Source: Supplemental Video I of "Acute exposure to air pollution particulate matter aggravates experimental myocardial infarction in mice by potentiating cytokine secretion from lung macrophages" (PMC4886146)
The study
The authors give C57BL/6J mice an air pollution particle surrogate, Residual Oil Fly Ash (ROFA), in saline through the nose, and ask whether and how it affects inflammation and experimental myocardial infarction.

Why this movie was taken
It belongs to a set of three intravital recordings (Videos I–III) of mesenteric venules in living, anaesthetised mice, about 3 h after intranasal saline, intranasal ROFA (1 mg/kg) or intraperitoneal TNF-α (200 ng, positive control). From the file order this is probably the saline control, but no label confirms it. Leukocytes were labelled fluorescently by a retro-orbital injection of rhodamine, and a loop of ileum was exteriorised for imaging. Single greyscale panel, 50 frames; no clock or scale bar is visible, and frame interval and scale are not given. The authors counted as rolling the leukocytes moving slower than erythrocytes, and as adherent those stationary for at least 30 s.

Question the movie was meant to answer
How do labelled leukocytes behave in the mesenteric venule under this treatment, and how many roll along or adhere to the vessel wall?

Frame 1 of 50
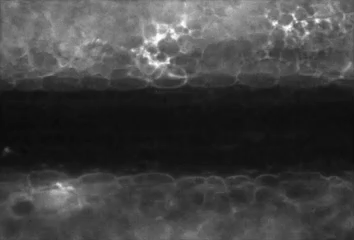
A mesenteric venule drains blood from the gut wall through a bed of fat, and its endothelium decides whether passing leukocytes stay in the stream or are slowed. In venules generally, endothelial P- and E-selectin catch leukocytes on brief bonds so that they roll; chemokines then activate their integrins, which hold them firmly on ICAM-1. TNF-α strengthens these steps. The experiment asks whether particles delivered to the airway can do the same in this distant vessel, presumably through circulating mediators.

Here the venule is wide and its wall looks nearly bare. The lumen is dark, as expected if little free rhodamine remains in the plasma and red cells absorb light, so a labelled leukocyte should stand out. Only one compact bright body, inside the lower wall at the left edge, is a candidate for a slowed or attached cell; a single frame cannot say whether it is moving. Very faint, broad smudges over the lumen could be out-of-focus wall or overlying tissue, and one frame cannot show whether any is a passing leukocyte. The rounded, dark-centred cells with thin bright rims flanking the vessel are most likely adipocytes, their lipid excluding dye. The brightest patches lie between such cells, outside the lumen, and are probably dye-rich stroma or resident cells, so they should not be counted as adherent leukocytes.

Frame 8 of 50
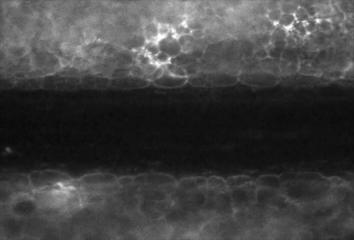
The venule's endothelium captures no new leukocytes over this interval: no labelled cell appears along either wall or creeps through the lumen. The one bright body keeps its place relative to the nearby fat cells and only sways with the tissue. Flowing blood would have swept a free cell away, so it may be a firmly attached leukocyte, held by integrins on the near or far wall, which would explain why it lies over the lumen rather than at the wall's edge. It is not simply round: a fainter lobe and a thin tail flank the bright core and stay fixed too. That would suit a leukocyte spread on the wall, but equally a stromal or perivascular cell just outside the vessel. Without a frame interval the 30 s adhesion criterion cannot be applied.

The faint smudges over the lumen stay in the same places, so they are more likely fixed, out-of-focus wall or overlying structures than passing cells. The fat cells show no response. So far this fits a quiescent endothelium, though cells passing too fast to resolve would be missed.

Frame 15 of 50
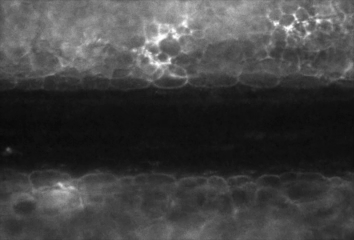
The venule still neither slows nor captures a visible leukocyte: no labelled cell enters, advances along the wall or stops there between frames 8 and 15. The compact bright body keeps its position against the neighbouring fat cells, neither creeping downstream nor detaching. This argues further against rolling, in which bonds break and re-form so the cell advances, but still cannot separate a firmly adherent leukocyte from a cell outside the vessel. The faint marks just inside both walls also stay fixed, so they are probably wall structure rather than rolling cells.

In other mouse preparations, exteriorising tissue can itself provoke rolling, as endothelial cells move stored P-selectin to their surface. No such response is visible here, which fits low selectin display, though fast flow, weak labelling or sparse frames could also hide brief contacts. The fat cells' slight shifts look like tissue motion and focal drift.

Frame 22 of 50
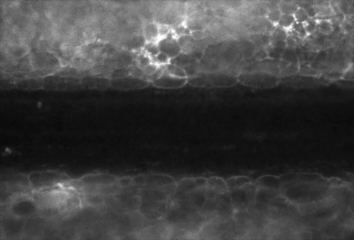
A clearly labelled leukocyte has now become visible in the venule, the first distinct newcomer of the movie. It appears as a small, compact body in the lumen, a short way in from the upper wall near the left side, and was absent one frame earlier. It is compact rather than drawn into a streak along the flow axis, so it moved little during the exposure. It may have been slowed by selectin bonds on the near or far wall, which would place it over the lumen. A free cell caught by a short exposure, or one drifting into focus, would look the same. Its next positions should distinguish rolling, arrest and simple passage; direction and speed cannot yet be read.

A much dimmer body has also emerged near mid-field in the lower half of the lumen since frame 20, hardly moving so far. It could be a weakly labelled or out-of-focus leukocyte held on the wall, but it is too faint to count with confidence.

The older bright body still holds its place, without creeping downstream. So little recruitment is probably compatible with a largely quiescent endothelium, and the clear arrival shows that a labelled cell in the lumen can be detected here.

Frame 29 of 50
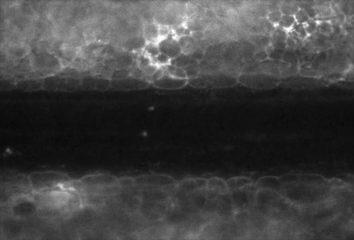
The venule's endothelium is now slowing a few leukocytes, and the best explanation is selectin-mediated rolling. The leukocyte that appeared at frame 22 creeps along the vessel axis to the right and gains speed at every step, covering about two cell lengths by frame 25 while the old bright body and fat cells only sway. It dims in that frame and is gone by frame 26. This run-up suits bonds failing faster than new ones form until the stream takes the cell, though it may also have left focus.

A second body appears near mid-field at frame 27 and a third, deeper in the lumen, at frame 28. The second lies at almost the same depth as the first cell, so it may be that cell recaptured downstream. Both shift slightly the same way, the third more clearly, so flow is probably rightward. Their abrupt appearance suits capture from fast flow onto the near or far wall. The dim body in the lower half drifts very slowly until frame 27, then slips downstream and smears out, as a weakly visible roller letting go might.

Selectin display therefore seems low but not absent, which modifies my quiescent reading. Exteriorising the gut could account for this: in mouse cremaster it moves stored P-selectin to the endothelial surface within minutes (PMC4396399). Firm arrest of the new cells is not shown.

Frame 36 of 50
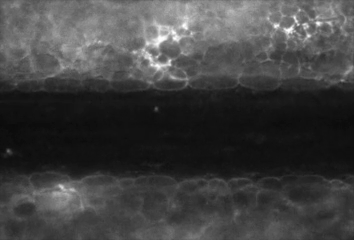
The venule's endothelium holds two leukocytes on transient bonds and then loses one, which strengthens the case for selectin-mediated rolling. The cell deeper in the lumen first creeps about half a cell length in three frames, leaps more than a whole cell length between frames 32 and 33, then takes progressively shorter steps to frame 35, about three cell lengths in all, while the fat cells beside the vessel stay put. A leap followed by slowing suits a load-bearing bond that snaps and new ones that partly catch the cell; on P-selectin in flow chambers, each broken tether makes a rolling neutrophil jump forward (PMC4928115). The cell is gone by frame 36, with no copy just downstream, so its last bonds probably broke and the blood carried it off.

The leukocyte nearer the upper wall creeps less than a cell length the same way, without a leap when the other cell jumps, so that jump is not tissue motion. It changes from elongated along the flow to more compact, perhaps pivoting on its attachments. It is slow rather than shown to be arrested; more bonds or early integrin engagement could explain this.

Both paths confirm rightward flow. The older bright body does not move, and no new cell is captured, so recruitment remains sparse.

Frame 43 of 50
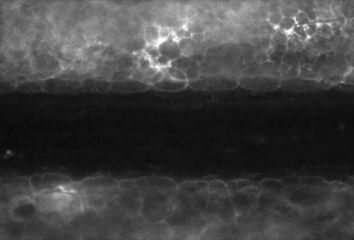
The venule's endothelium loses its hold on the leukocyte near the upper wall, which now looks like a roller and not a cell on its way to firm arrest. It creeps downstream by only a fraction of a cell length per frame until frame 41, then advances about half a cell length in one step as its outline lengthens along the flow. At frame 43 the compact cell is gone, and a faint streak several cell lengths long lies directly downstream at nearly the same depth. That is probably the freed leukocyte smeared by its own speed. Bonds seem to have broken faster than new ones formed until shear pulled it free. This weakens my suggestion of early integrin engagement.

Another leukocyte, dimmer and more diffuse, appears near the right end at frame 38, while the upper cell is still attached, so it is separate from that one. It may be the deeper cell lost at frame 36, caught again farther downstream. It creeps about a cell length by frame 43, consistent with slow rolling; weak labelling or a deeper wall position could explain its dimness.

The old bright body remains the only candidate adherent cell. Capture continues at a low rate, without visible accumulation.

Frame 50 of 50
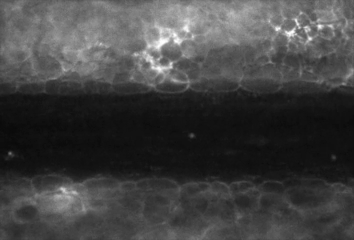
The venule's endothelium ends the movie still catching leukocytes and, as far as can be seen, arresting none of them. The dim leukocyte near the right end is gone by frame 44, so it probably detached. Another faint body is just visible near that end at frame 44, clear at 45 and fading at 46, creeping about half a cell length. It lies at the depth of the upper-wall leukocyte freed by frame 43, so it may be that cell briefly recaught.

From frame 45 to 48 a thin streak crosses most of the field near the lower wall, advancing ten or more cell lengths per frame. It is probably a free leukocyte in the blood, and shows how fast an unheld cell travels even near the wall. The creeping cells cover mostly a fraction of a cell length per frame, dozens of times slower, which supports adhesive rolling over simple drift. A separate leukocyte appears farther downstream near the right end, toward the lower wall, at frame 46 and creeps less than a cell length by frame 50. A further one appears in mid-lumen at frame 48, advances about a cell length in two frames and brightens, perhaps as it settles on the near or far wall.

Overall, seven slow tracks, plus one very dim one, may represent as few as four clear cells if recaptures are counted once. Only the old bright body could be adherent. This suits low selectin display with little integrin activation, as expected of a saline control, but this movie alone cannot identify the treatment.

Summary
The endothelium of a mesenteric venule can slow passing leukocytes on brief selectin bonds and, if chemokines activate leukocyte integrins, hold them on ICAM-1. In this movie it captured few cells and visibly arrested none of them. Through frame 15 no labelled cell entered or stopped. Only one bright body was present, and it stayed fixed relative to the fat cells throughout. The first clear newcomer appeared at frame 22, crept downstream ever faster and was gone by frame 26; a much dimmer body lingered from about frame 20 to 27. Two more leukocytes were visible by frame 28. The deeper one leapt forward, slowed and vanished at frame 36; the one near the upper wall crept, lengthened along the flow and broke away at frame 43, leaving a faint streak just downstream. A dim cell near the right end lasted from frame 38 to 43, another from 44 to 46, and two others were creeping at the end. Between frames 45 and 48 a probable free leukocyte streaked along the lower wall at ten or more cell lengths per frame, dozens of times faster than most of the creeping cells. Slow, uneven movement followed by abrupt loss fits selectin rolling that shear eventually ends. Low selectin display with little integrin activation is my inference, since neither molecule was imaged.

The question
The movie answers this partly. Seven clear slow tracks look like rolling, and may be as few as four cells if some were released and caught again. The clearest evidence is in frames 22–25, 27–42 and 46–50. None of these cells was shown to arrest. The only candidate adherent cell is the bright body at the left, present from frame 1 to 50, but its fixed lobe and tail would also suit a cell outside the vessel. Without a frame interval, neither the 30 s criterion nor rolling speed in absolute units can be applied. Erythrocytes are not resolved, but the fast leukocyte gives a reference for unheld cells near the wall. In the two companion recordings, probably ROFA and TNF-α in file order, an automatic count finds about 38 and 147 bright cells per frame in a lumen of similar area in the image, against about two here. Most of those cells also creep, and few stay fixed. This movie is therefore the least recruited of the three, as expected of saline. Labels are not confirmed, and one vessel per condition with unknown scale and labelling strength cannot prove a treatment effect.

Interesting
1. The slow leukocytes all appear from about frame 20 onward. Handling or illumination might be moving stored P-selectin to the endothelial surface, as exteriorising does in mouse cremaster (PMC4396399), but with so few cells chance is a good alternative. My confidence is low. Longer recordings at different light doses, with and without P-selectin-blocking antibody, would test it.

2. Released leukocytes may be caught again within the same vessel. The upper-wall cell breaks away at frame 43 as a streak, and a slow cell appears downstream at the same depth at frame 44; the losses at frames 26 and 36 are likewise followed within two frames by a slow cell downstream. The gaps could be covered at about the speed of the fast leukocyte or less. My confidence is moderate for the first case and low for the others, since brightness differs. Faster imaging with individually tagged cells would settle it, and would show whether a few rolling cells are being counted several times.

3. The brightest tissue lies among clusters of small, probable fat cells beside the vessel and persists throughout. It could be dye-rich stroma, macrophages or a fat-associated lymphoid cluster, which in mouse mesenteric fat holds B cells, T cells and myeloid cells around adipocytes (PMC5174133). I am confident of the pattern but not of the cell type. Staining for CD45, F4/80, B220 and perilipin would identify it.

